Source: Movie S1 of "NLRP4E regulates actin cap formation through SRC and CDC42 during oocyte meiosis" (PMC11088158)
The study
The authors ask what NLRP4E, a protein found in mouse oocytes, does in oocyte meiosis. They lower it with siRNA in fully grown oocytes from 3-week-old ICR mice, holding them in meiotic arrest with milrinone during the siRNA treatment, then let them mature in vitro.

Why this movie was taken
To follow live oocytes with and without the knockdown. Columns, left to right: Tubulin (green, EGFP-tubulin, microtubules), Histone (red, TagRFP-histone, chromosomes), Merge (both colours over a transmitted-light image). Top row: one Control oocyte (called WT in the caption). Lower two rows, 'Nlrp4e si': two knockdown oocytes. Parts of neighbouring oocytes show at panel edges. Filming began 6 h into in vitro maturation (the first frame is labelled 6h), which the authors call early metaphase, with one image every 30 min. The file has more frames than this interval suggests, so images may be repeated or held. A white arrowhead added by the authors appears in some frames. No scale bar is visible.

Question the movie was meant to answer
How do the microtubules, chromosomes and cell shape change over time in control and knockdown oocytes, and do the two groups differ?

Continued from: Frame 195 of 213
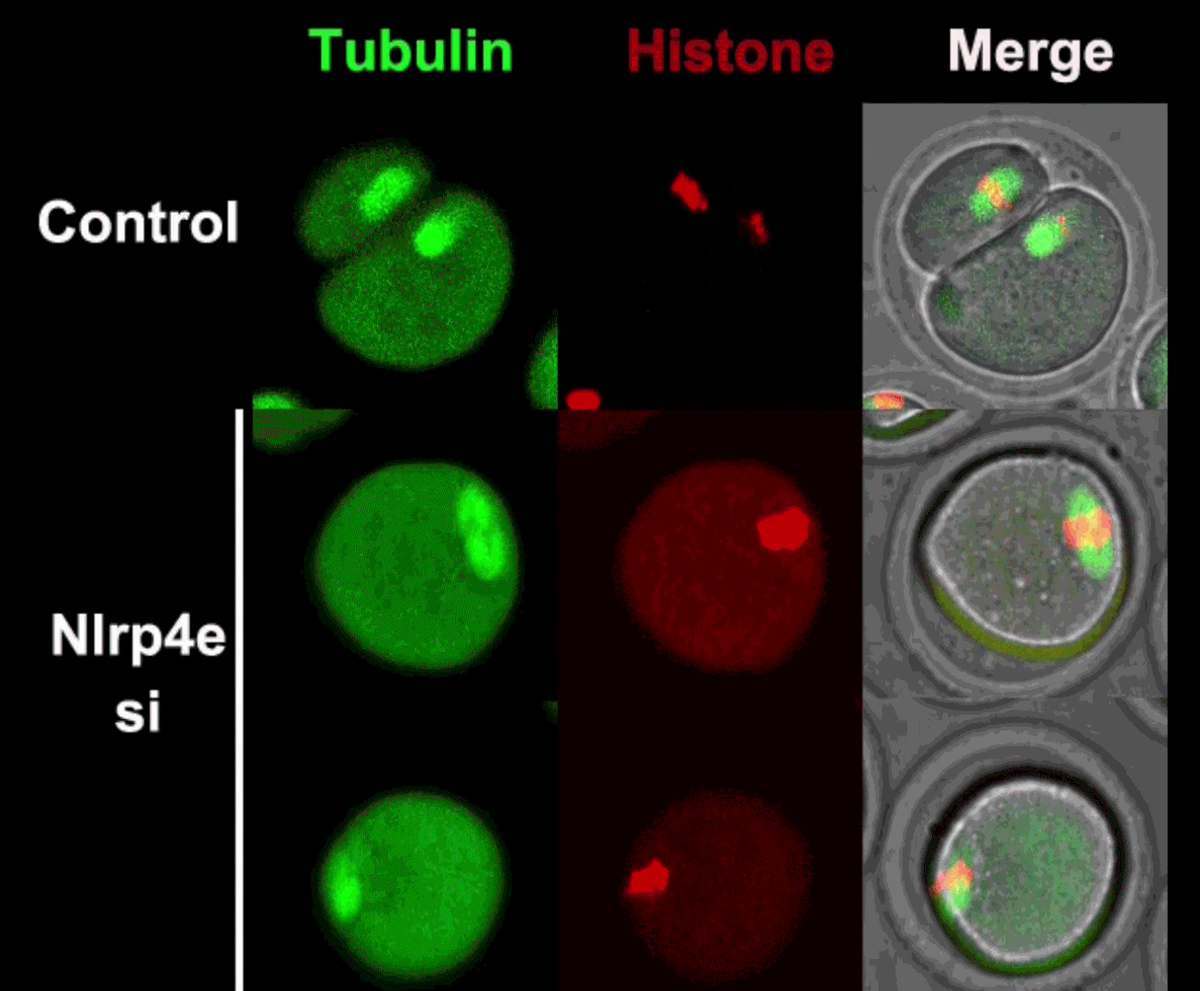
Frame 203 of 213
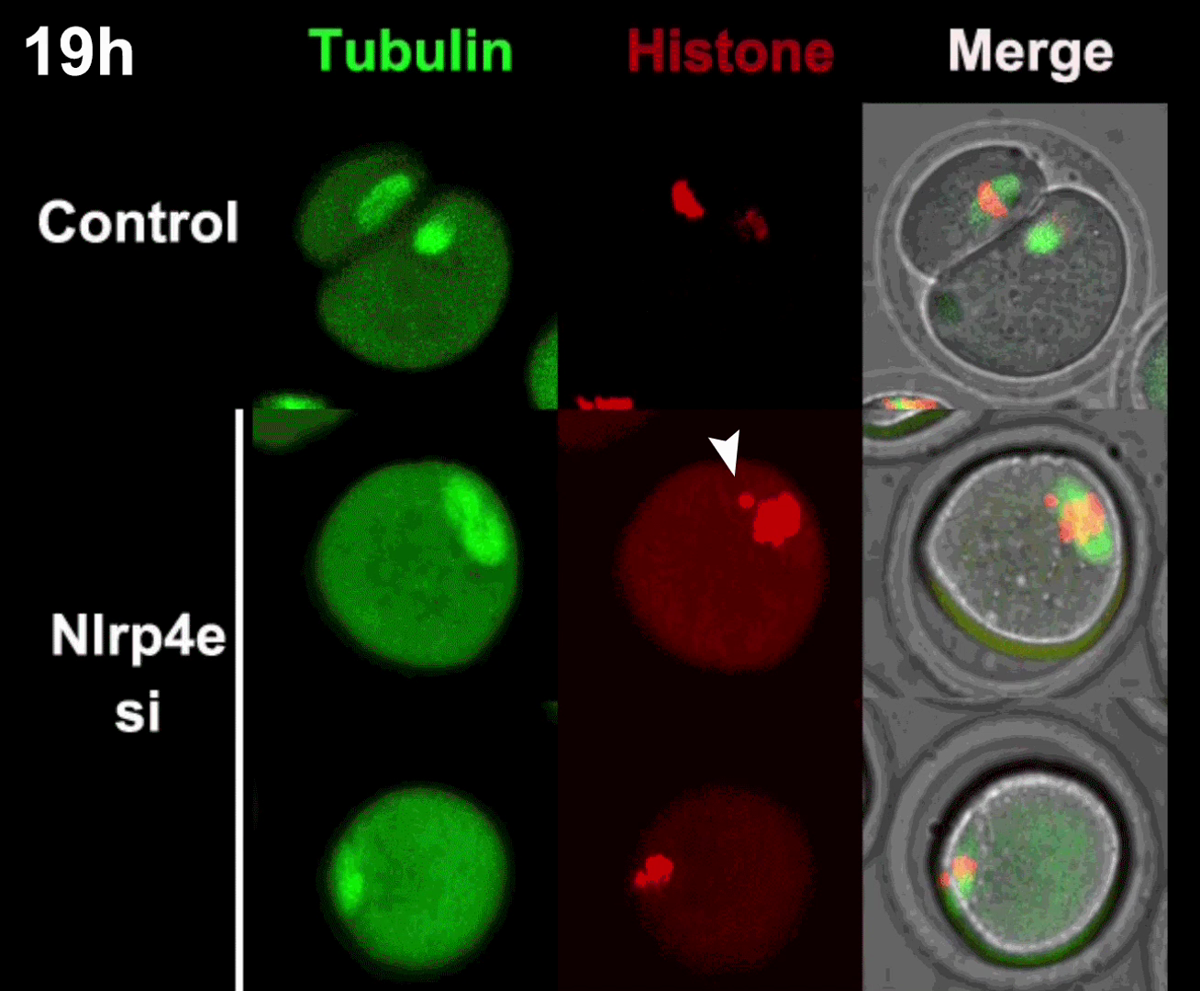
The first knockdown oocyte again fails to hold all its chromosomes on the plate. Over two imaging steps to 19 h its spindle tilts, and in the second step a small histone-positive body appears at the arrowhead, apart from the main mass and beside the spindle half on the cytoplasmic side. The main mass becomes rounder and more lobed. A similar body was seen at about 13.5–14.5 h and then lost, so alignment is probably unstable, with kinetochore attachments repeatedly made and lost, though this need not be the same bivalent.

The second knockdown oocyte's compact mass also loosens, extending a small, nearly detached piece toward the cortex beside a narrower microtubule band. Neither oocyte separates homologs or furrows, 9 h after the control's anaphase, which fits metaphase I arrest with sustained checkpoint signalling, still unmeasured.

The control's polar body keeps a compact plate across its spindle. The oocyte's own chromosomes dim and look scattered, probably from drifting focus, and no sister separation is evident in either cell.

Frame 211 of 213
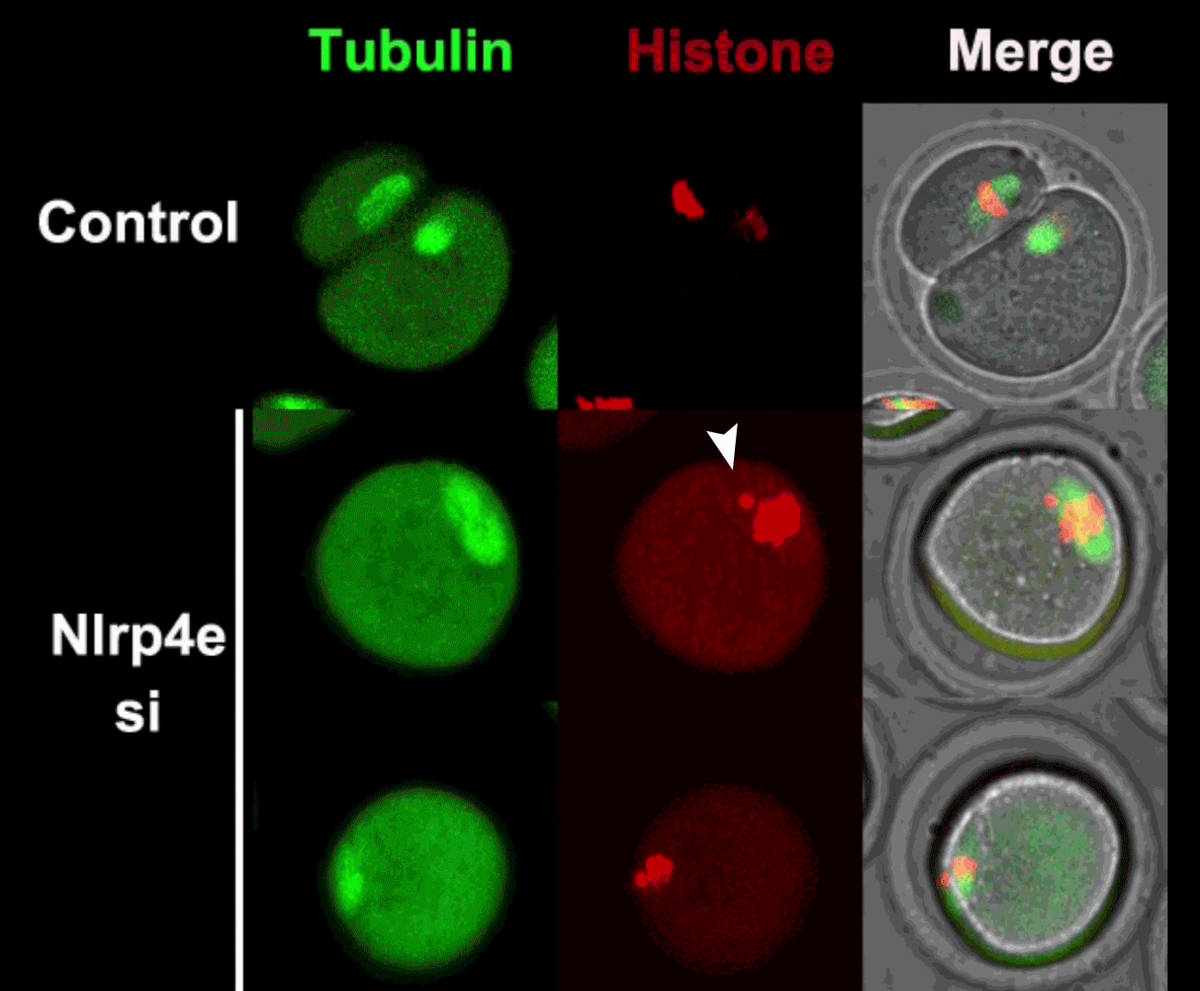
No oocyte visibly changes: the 19 h mark goes off over what is evidently one held image, so this stretch probably adds no biological time. The histone-positive body outside the first knockdown oocyte's main mass therefore still rests on a single late time point, and its stillness says nothing about whether it is attached to microtubules.

The movie ends with a clear divergence. The control separated its homologs and divided, though with an abnormally large polar body, and both its cells built meiosis II spindles. Both knockdown oocytes kept unseparated chromosomes on cortical microtubules and never furrowed. They assembled and placed spindles off-centre, and the second even formed a bar-like plate early, but neither held a tidy plate or entered anaphase I. A stray piece alone is not distinctive, since the control also had one briefly at 7 h; its recurrence without anaphase is. Faulty kinetochore attachment that keeps the checkpoint restraining the APC/C is a plausible link, but neither was measured. The second knockdown's section has lost about a quarter of its area since 6.5 h, so poor health is a real alternative, and with three oocytes and no rescue shown, injection damage or off-target siRNA effects remain possible.

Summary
Mouse oocytes align paired homologs on an acentriolar spindle. The checkpoint then normally lets the APC/C trigger homolog separation, and the oocyte expels a polar body and arrests in metaphase II. At 6 h all three oocytes had condensed chromosomes and an off-centre spindle signal. The control formed a plate by about 7 h, separated its homologs at about 10 h, then furrowed from one side beside a spindle parallel to the cortex. By about 12.5 h the furrow had nearly divided it into an oocyte and a very large polar body, roughly 0.6 of the oocyte's diameter in section. In other mouse oocytes, near-equal cleavage follows when an anaphase spindle at the cortex is not perpendicular to it and does not protrude (PMC6168559). The oocyte rebuilt a spindle by 15 h and aligned its chromosomes at 16 h; the polar body formed its own plate by about 17.5 h. Neither cell showed sister separation by 19 h. Both knockdown oocytes kept remodelling microtubules near the cortex, with unstable or irregular chromosome masses, but never visibly separated homologs or furrowed in the 9 h after the control did. This fits prolonged metaphase I, perhaps through faulty attachments and restrained APC/C; neither was measured.

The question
The movie answers partly. It clearly shows that these oocytes differ: the control goes through anaphase and division (frames 55–112) and builds meiosis II spindles (137–187), while both knockdowns remain undivided through 19 h (211). Microtubules in the first knockdown can form a bipolar spindle (170), but its chromosomes stay broad, and an outlying body appears around 13.5–14.5 h (121–133) and again at 19 h (203, 211). The second forms a bar-like plate at 8 h (23) that later thickens, but is harder to read because of tilt and focus. Both knockdowns also lose section area, which the control does not before it divides. One control, itself dividing abnormally, and two knockdowns cannot establish a group difference, exclude injection damage or off-target effects, or identify the mechanism.

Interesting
First, the control's very large polar body builds a spindle and plate (frames 153–187). It probably inherited enough cytoplasm to share the metaphase II state; I am fairly confident of the spindle, less of the arrest. Test with CDK1 activity sensors, Emi2 depletion and artificial activation of both cells.

Second, the first knockdown's outlying body stays apart for three images, approaches the main mass, is lost and reappears. This could reflect repeated loss of kinetochore attachment; confidence is moderate, because overlap or focus could hide it. The control also had a small piece off its plate at 7 h (frame 14), but that was gone one image later and anaphase followed. Test by tracking kinetochores in 3D, with cold-stable microtubule and Mad2 staining, checkpoint inhibition and siRNA-resistant Nlrp4e rescue.

Third, both knockdown oocytes become smaller in section. The second loses about a quarter of its area between 6.5 and 19 h, steadily through the later hours; the first loses about a seventh, nearly all by 10 h, as it turns angular. Volume loss could signal poor health or osmotic stress, which might itself stall meiosis. I am confident of the smaller sections, less so of the volume loss, since a drifting focal plane could contribute. Test with full-depth volume measurements, viability dyes and injected control-siRNA oocytes.

